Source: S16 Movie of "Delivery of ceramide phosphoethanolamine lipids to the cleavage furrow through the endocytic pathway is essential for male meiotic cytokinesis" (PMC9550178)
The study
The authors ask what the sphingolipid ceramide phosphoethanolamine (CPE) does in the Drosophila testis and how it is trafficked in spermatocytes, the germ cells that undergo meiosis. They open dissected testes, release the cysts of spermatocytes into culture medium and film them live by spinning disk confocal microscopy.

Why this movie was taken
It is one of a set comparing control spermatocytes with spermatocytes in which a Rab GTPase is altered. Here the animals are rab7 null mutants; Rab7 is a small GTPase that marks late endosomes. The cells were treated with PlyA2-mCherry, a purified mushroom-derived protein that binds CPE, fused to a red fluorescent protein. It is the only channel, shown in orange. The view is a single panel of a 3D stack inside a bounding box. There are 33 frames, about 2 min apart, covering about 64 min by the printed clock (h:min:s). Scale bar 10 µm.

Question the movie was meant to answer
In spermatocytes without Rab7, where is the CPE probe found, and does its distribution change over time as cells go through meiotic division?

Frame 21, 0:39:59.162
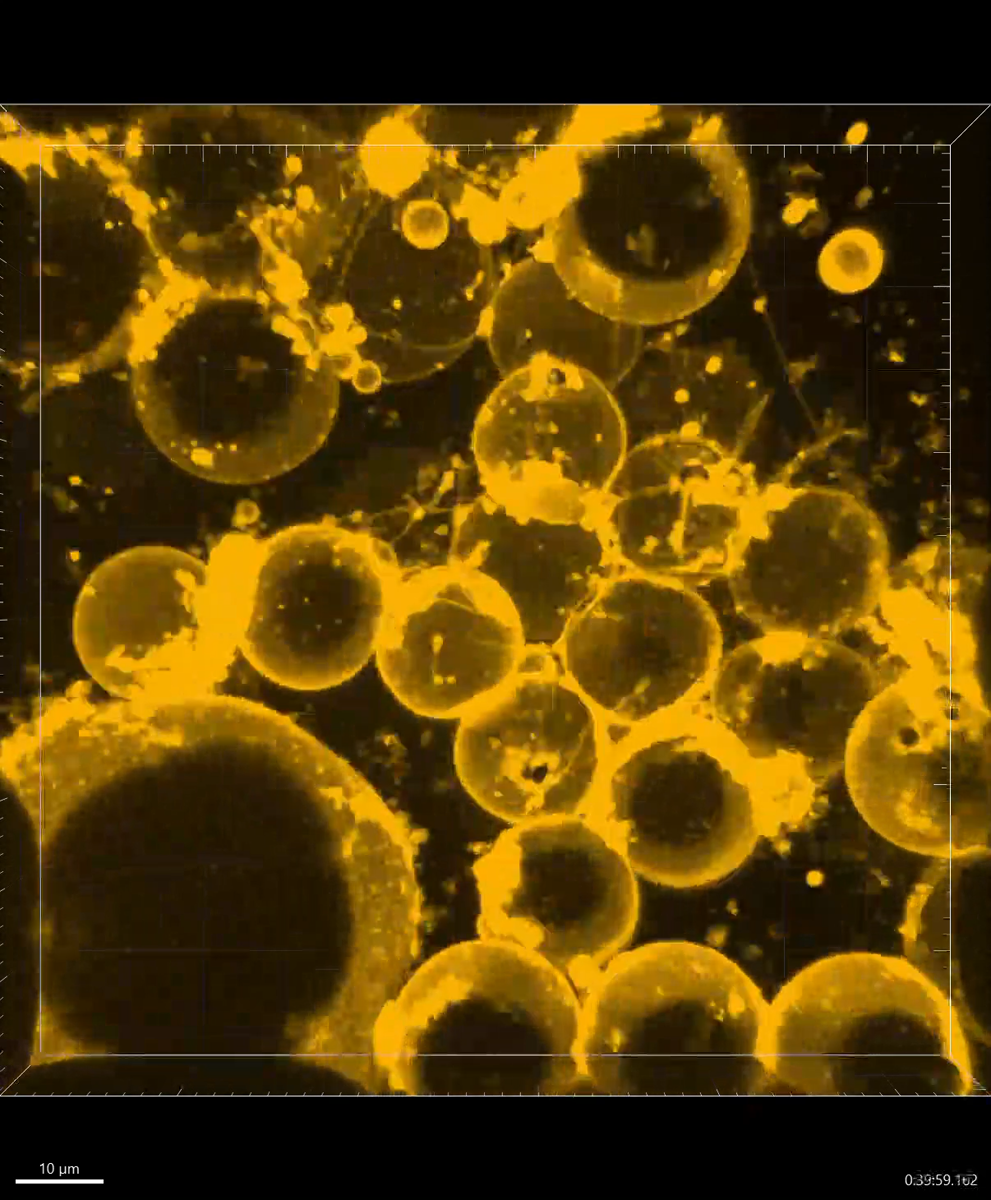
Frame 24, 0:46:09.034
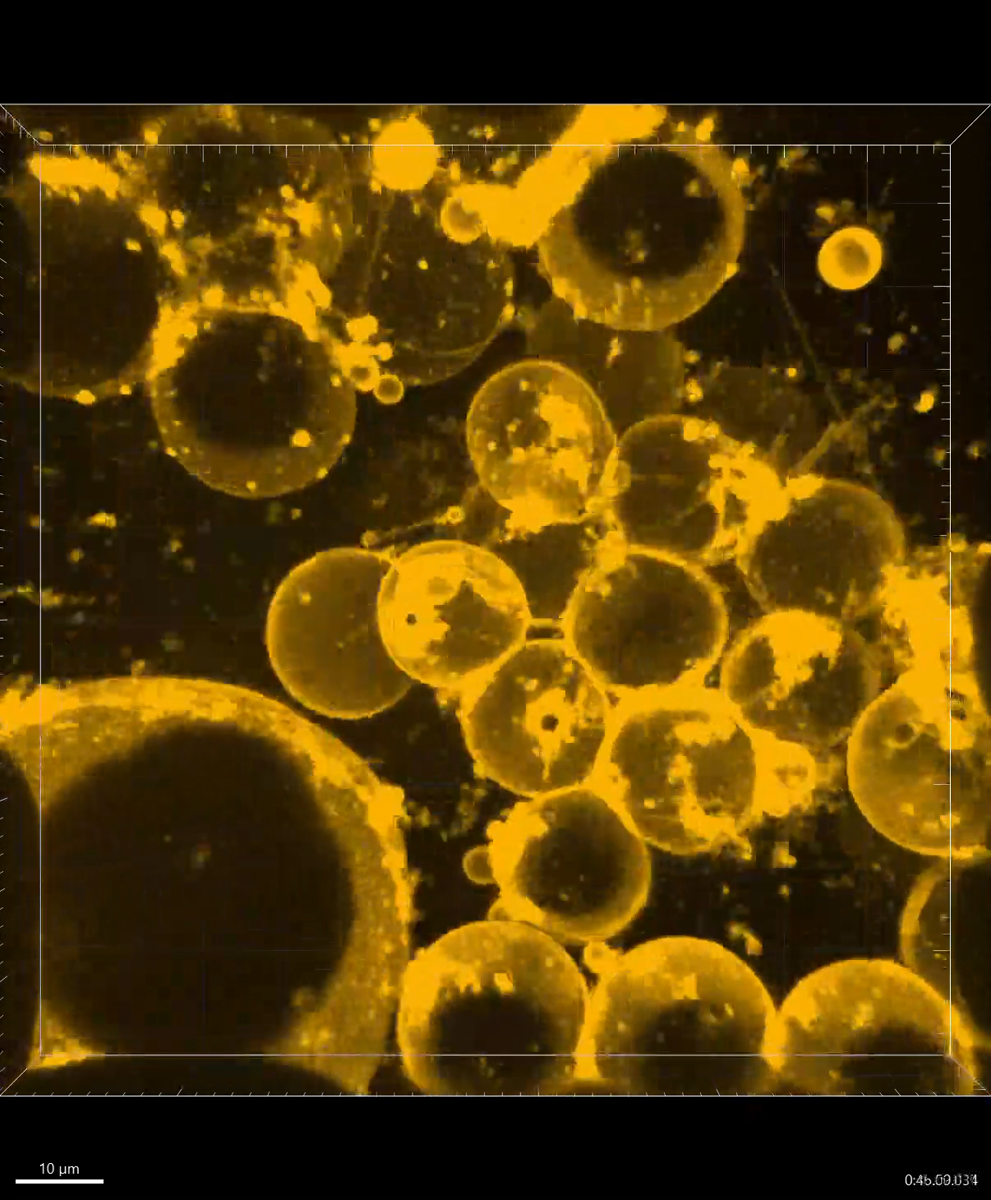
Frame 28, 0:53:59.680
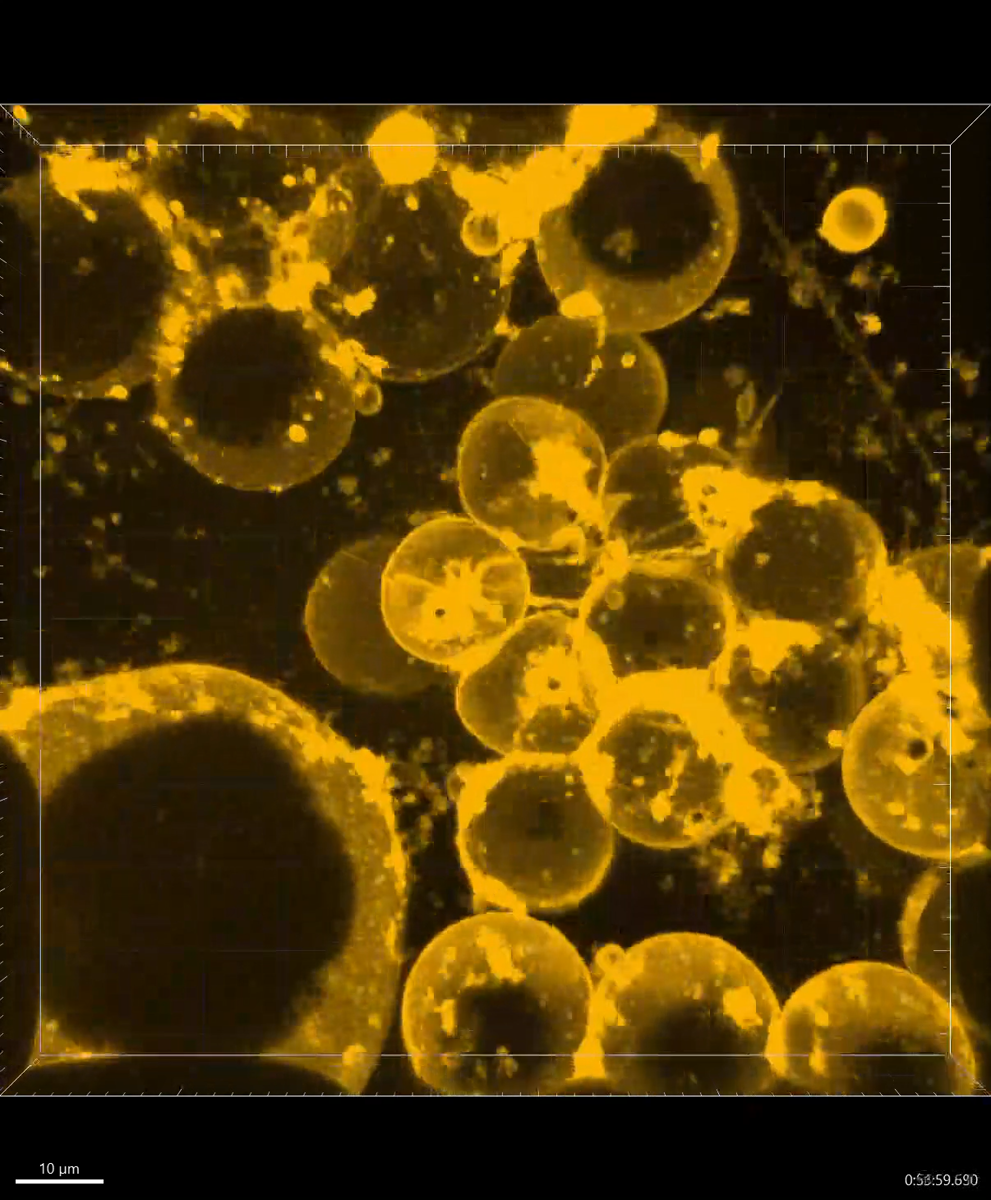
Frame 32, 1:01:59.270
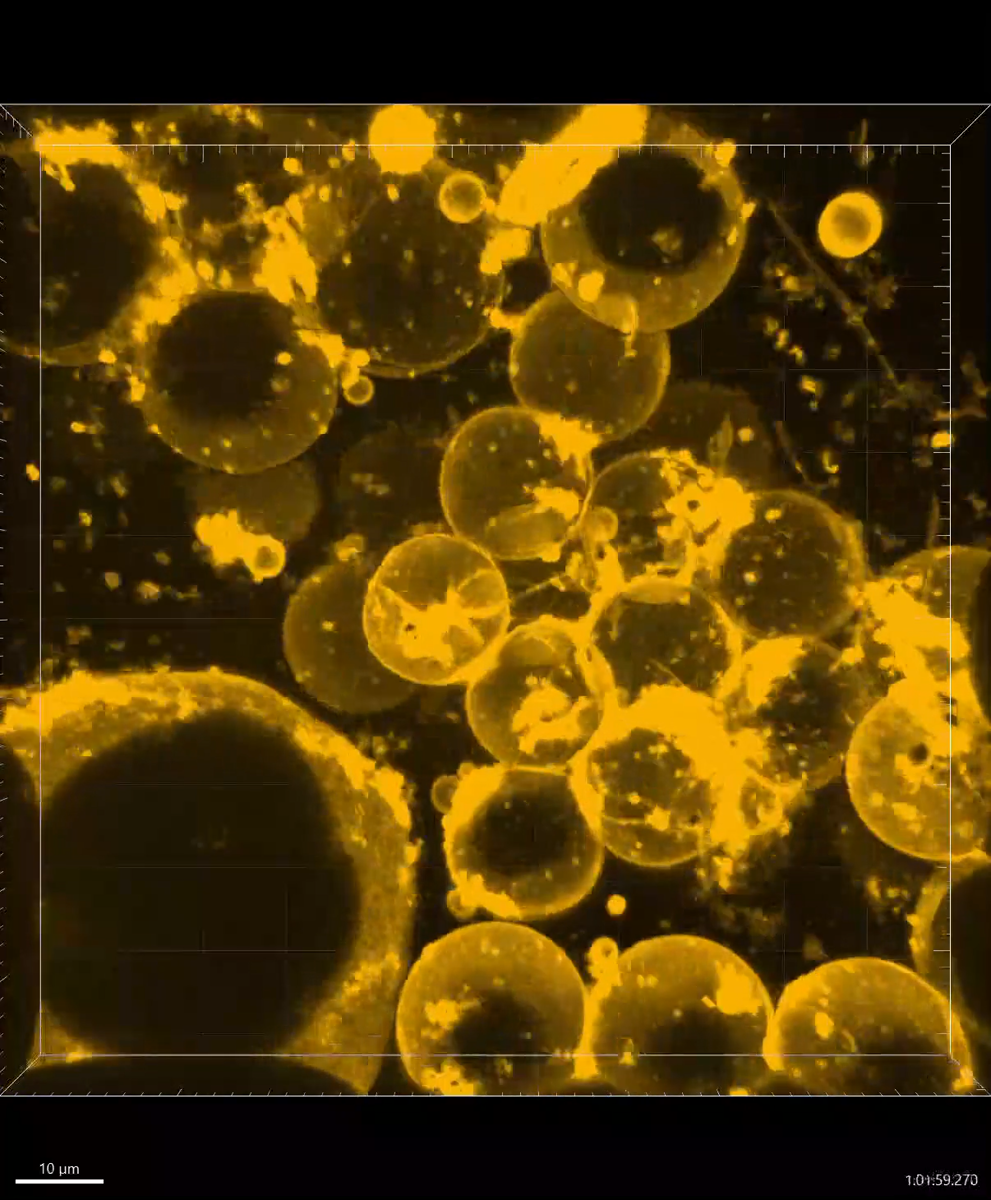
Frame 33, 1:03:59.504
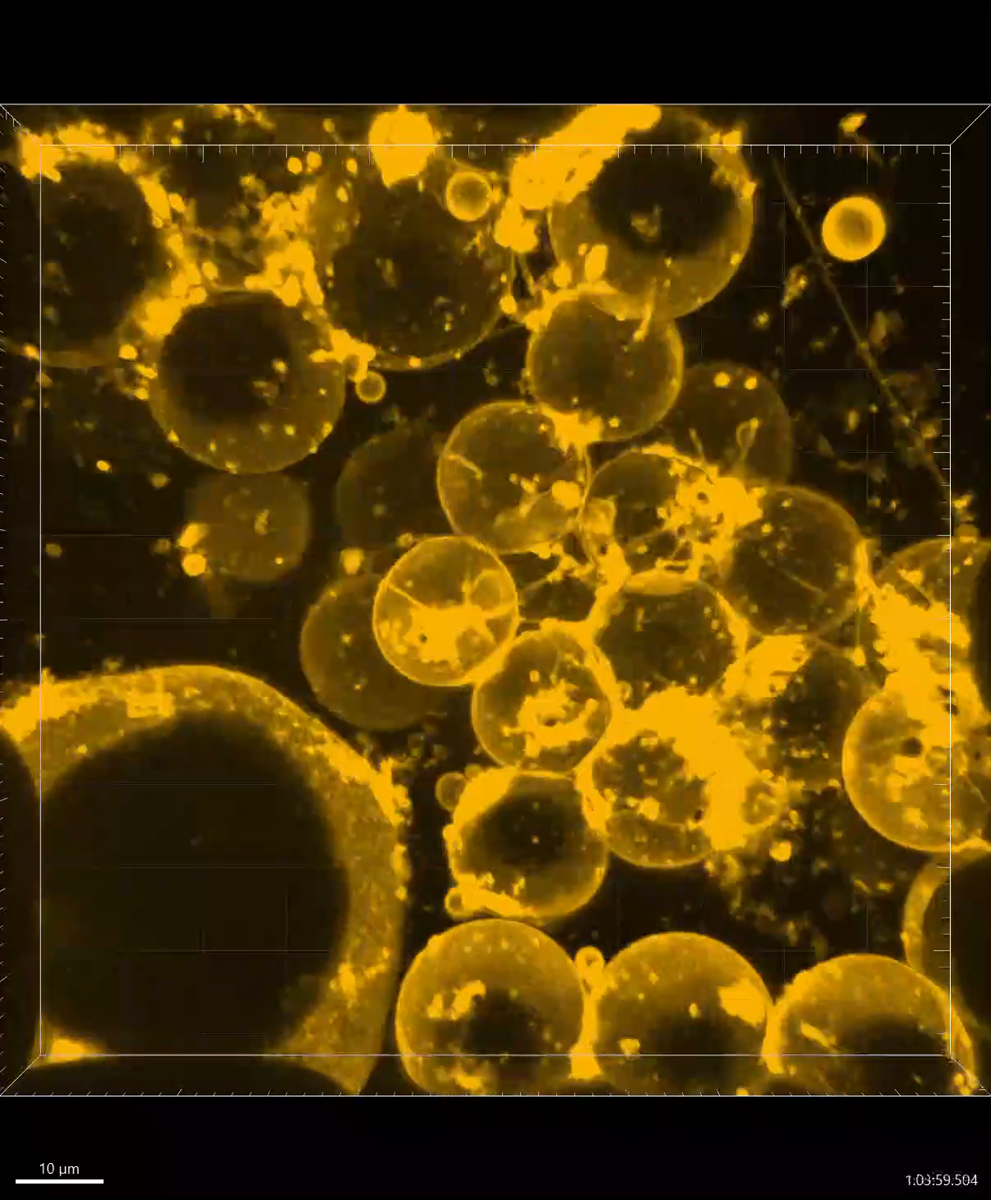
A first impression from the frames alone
A pore-like unlabelled spot ringed by CPE probe appears in a cell never seen to divide. Seen: this cell can be followed back as the dim round body under the label mass from frame 1. It gains a rim around frames 12-15, and at frame 20 shows an unlabelled hole ringed by bright bodies. The hole narrows from about 2.7 to 1.8 µm, and label around it becomes a rosette with a radial streak. No waist or two-lobed stage of this cell is visible, so my notes were too quick to call it a daughter. Known: fly male germ cells keep ring canals 1-2 µm wide. Inference: it may have divided along the viewing axis with its sister hidden, leaving the furrow face-on. Otherwise it is an older bridge rotated into view, a vacuole, or a label gap. CPE-rich material gathering round a maturing bridge would be new.

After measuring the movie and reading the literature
Germ-cell bridge probably seen end-on, ringed by probe
In one fly germ cell a dark hole ringed by lipid probe appears and narrows over about 20 minutes; it is probably the channel left by that cell's own division seen end-on, but the sister cell was never seen and no bridge marker was present.

Two things must be said first. The sister cell that a bridge requires was never seen, and the tests that would settle the matter, a z-section and a septin or anillin marker, cannot be run on this single-channel rendered movie.

The hole itself is real, in one cell. It is clear from frame 20, moves with the cell, and narrows from 2.5 to about 1.2 µm by frames 28-30, while the bright surround grows from 9 to 27 µm² by frame 25 and then levels off. The last sizes are blurred by overlying label.

Fly spermatocytes do not finish cutting apart; sisters stay joined by ring canals 1-2 µm wide. Two of about six divisions visible in this movie help to read the hole. The left cell divides in plane, its daughters then overlap, and from frame 23 a 1.1 µm ringed hole with similar bright material lies within the overlap. At upper right a tilted furrow closes from about 15 µm at frame 11 to 2-3 µm at frame 19. The focus hole, 2.5 µm at frame 20, fits that schedule, and the cell is about 15.5 µm wide, within the range of five known daughters. I put a meiosis I furrow or young bridge seen face-on at about 70%.

Evidence against: the other four or so divisions show no face-on hole. An undivided right-edge cell has up to four dark holes, so a hole is not proof of a recent division; it may be an inherited mitotic bridge (15%) or a label gap (13%). The measured right-edge hole does not narrow, which favours the division reading for the focus cell. Control furrows in the paper level off near 2.8 µm (Fig 4C), wider than here. The focus cell's size before division could not be measured. The left-pair hole is smaller than the focus hole at the same time, and shrinks unevenly.

The paper already reports probe bodies reaching the furrow in rab7 mutants (S9 Fig), shows furrows end-on (Fig 6) and in the imaging plane (Fig 7). In the Rab11 movie S12, bodies sit at the bridge in three of three pairs in the crop and later leave it. No face-on hole was found in five other movies, sampled mostly at low magnification.

What remains beyond the paper is small: one probable bridge followed end-on with probe building up round it. Whether that material is endosomal or lies in the cleft between sisters, and whether loss of Rab7 matters, is untested.

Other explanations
Older, mitotic bridge rotated into view: about 15%. For: 1 undivided right-edge cell shows up to four dark holes by eye, as inherited ring canals would; these were not verified as ring canals either. Against: its measured hole stays 1.8-2.4 µm without narrowing (1.86, 1.78, 2.36, 2.05, 2.03), while the focus hole halves.
Label gap later covered by probe: about 13%. For: saturated single channel, bright mass beside the cell until frame 19, bright area triples while the hole shrinks; the right-edge holes could be gaps too. Against: round, persists while the cell moves, and a similar hole lies between known sisters.
Vacuole or dark organelle: about 2%. Against: it opens in the membrane haze with a rosette around it.
Rendering or compression artefact: under 1%. Followed over at least 10 frames moving with the cell.

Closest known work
PMC9550178 (opened; source, nearest): same probe, genotype and event, probe-positive bodies at the furrow including end-on views. Left as new: only following one narrowed, probably face-on, bridge with probe building up round it. PMC8870657 (opened in passages): fly male germ cells keep ring canals of 1-2 µm after incomplete cytokinesis; the passages read do not concern CPE at bridges. PMC4006750 and PMC5303273 (openings only): GOLPH3/Rab11 and Rab1 in spermatocyte cytokinesis. PMC12714868 (opening only): a CPE biosensor, no bridges mentioned there.

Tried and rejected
Circle fits to the exposed arc before frame 16, and again at frames 20 and 23: 15-31 µm apart from one collapsed fit, unusable; replaced by rim fits at frames 21-23. Dark oval at frames 18-19 as the open furrow: rejected, since other cells show the same dark core, consistent with a mid-cell view. Blind hole detector: too many scattered hits and misses to count holes. Rosette intensity in rab7 against control: not possible, display saturates and no face-on control bridge was found.

